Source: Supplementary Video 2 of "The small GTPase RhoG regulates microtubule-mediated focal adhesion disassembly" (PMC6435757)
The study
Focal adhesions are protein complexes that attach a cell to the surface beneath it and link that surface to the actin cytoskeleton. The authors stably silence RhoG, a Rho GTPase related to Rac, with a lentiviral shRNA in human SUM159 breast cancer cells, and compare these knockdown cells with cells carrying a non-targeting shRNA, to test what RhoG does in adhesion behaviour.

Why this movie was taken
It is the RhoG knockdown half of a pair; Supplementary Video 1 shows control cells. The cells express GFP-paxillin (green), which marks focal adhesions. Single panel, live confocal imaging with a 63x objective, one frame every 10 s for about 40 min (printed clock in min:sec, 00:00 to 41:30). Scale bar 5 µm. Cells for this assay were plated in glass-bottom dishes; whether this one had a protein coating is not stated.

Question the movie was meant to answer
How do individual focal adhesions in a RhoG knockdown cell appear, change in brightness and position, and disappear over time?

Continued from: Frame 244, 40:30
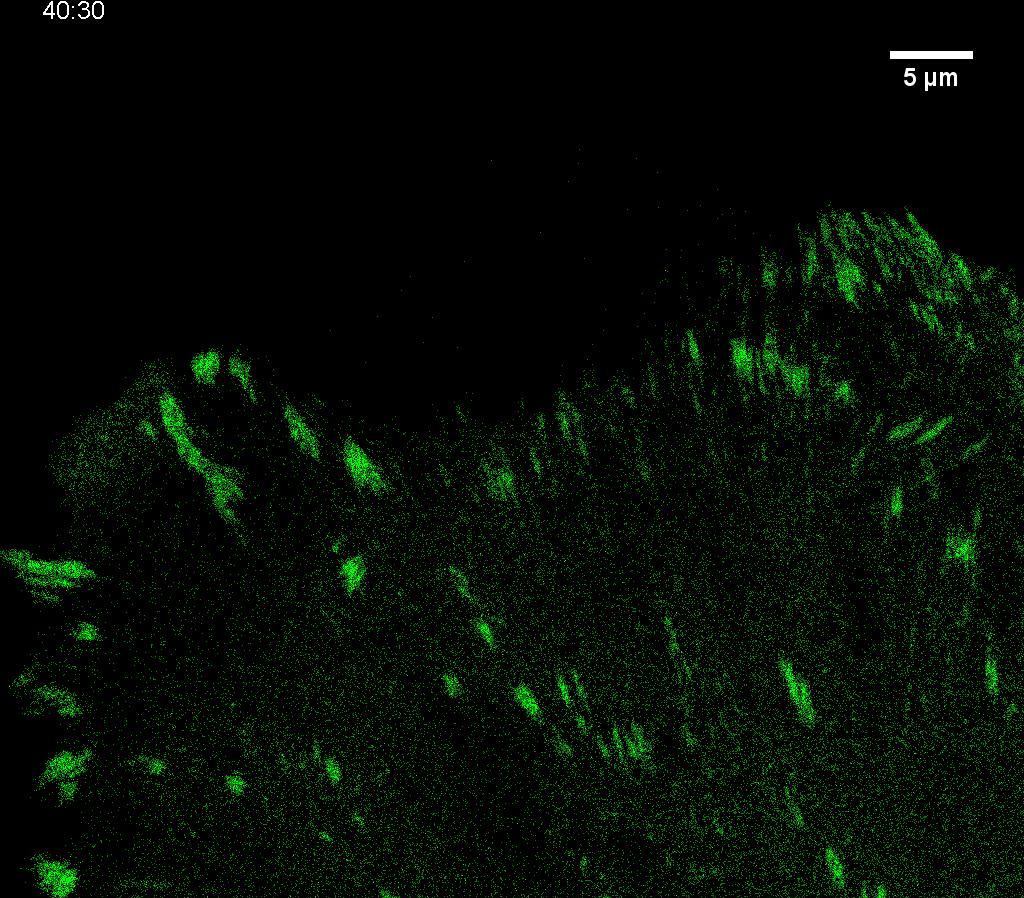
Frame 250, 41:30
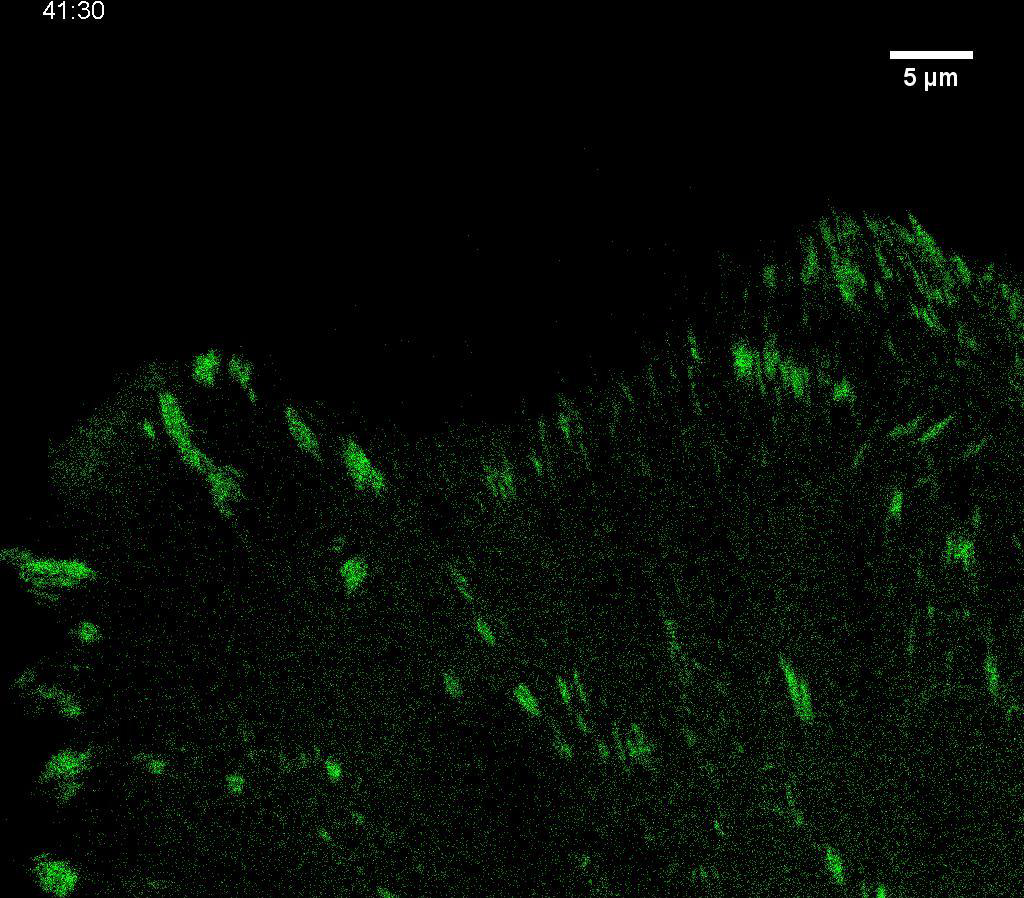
The cell mostly holds its grip through this final minute, while clearing more paxillin from the vacated lobe. The faint strands between the lobe's outer remnants and the older row thin further, and the small cluster outside that row loses nearly half its paxillin signal. The row itself stays bright and in place, so it now probably anchors this part of the margin. The neighbouring sheet neither advances nor retreats measurably and keeps its aligned streaks. On the flank, the upper anchor's inner fork looks slightly thinner, continuing its slow loss, while the tip adhesions hold. One minute is too short to show much sliding.

Over the whole movie, this RhoG-silenced cell still assembles, strengthens, slides and dismantles adhesions. Turnover is fastest near moving margins; beneath the body many adhesions last throughout, though most lose paxillin slowly. Silencing therefore does not abolish the cycle, but whether it alters adhesion lifetimes, sliding or disassembly rates requires measurements against the control movie.

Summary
Focal adhesions let this RhoG-silenced cell grip the glass, and GFP-paxillin reports their assembly and loss. At 00:00 a broad lamellipodium lies ahead of small adhesions and older, larger ones. By 10:40 protrusion has narrowed to a central lobe. As the lobe stalls, streaks assemble along its edge (12:30 to 16:00), probably because actomyosin loads young adhesions. Flank adhesions fade in turn until about 16:00 and the margin retracts, but from about 21:00 that flank spreads again and new adhesions mature there. The shoulder collapses between 24:50 and 29:50, stranding one adhesion that is gone by 29:00. A newer front sheet stops advancing at about 30:00, slips back about 1 µm and gathers paxillin into aligned streaks by 35:10, while the old lobe is dismantled between 33:20 and 40:30, its margin falling back onto an older row. Protrusion thus moves around the edge, adhesions strengthen where it pauses, and local retraction removes them. Many larger adhesions beneath the body remain to the end, but most keep less than half their starting paxillin, a bigger fall than that of the diffuse signal, so slow disassembly probably adds to bleaching.

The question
The movie answers this partly. New adhesions appear as faint spots near advancing or stalled edges; most vanish, while some brighten and elongate (flank, 22:30 to 27:20; front sheet, 32:30 to 35:10). Disappearance takes several forms: fading while drifting inward (11:30 to 15:10), fading almost in place (25:40 to 29:00), loss from the outer end (long streak, 00:00 to 24:50), and splitting into inward strands (33:20 to 38:40). Some flank adhesions slide inward at both ends (05:20 to 10:40; 29:50 to 40:30), and the older row behind the front shifts inward by about 1 µm over the movie. One cell, bleaching and crowded small adhesions limit lifetimes and rates. The single control cell filmed for comparison also spreads on one side, withdraws on another and loses adhesion clusters there, so RhoG's contribution cannot be judged without measurements across many cells.

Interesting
First, the long flank streak loses roughly 6 µm from its outer end by 24:50, then between about 28:00 and 30:00 extends a tail back almost to its starting point; its inner body later thins. Paxillin may reassemble along a surviving actin bundle or integrin track. The reversal is clear, the track a guess; image actin and integrin together, and photobleach the tail.

Second, a long-lived adhesion beneath the body extends by about 2 µm at its front-facing end between 00:00 and 41:30 while losing about 1 µm at its rear. Deep neighbours creep the same way by no more than about 0.5 µm, so shared drift explains only part. It may add protein at one end and lose it at the other. I am moderately sure; FRAP at each end would test it.

Third, lobe retreat ends at a row of adhesions present since 00:00, which by 41:30 looks more divided into streaks, and its outermost member brightens by about half as the lobe goes. The row may act as a backstop that takes up load. The position is clear, the load transfer uncertain; traction microscopy or laser ablation of the row would test it.

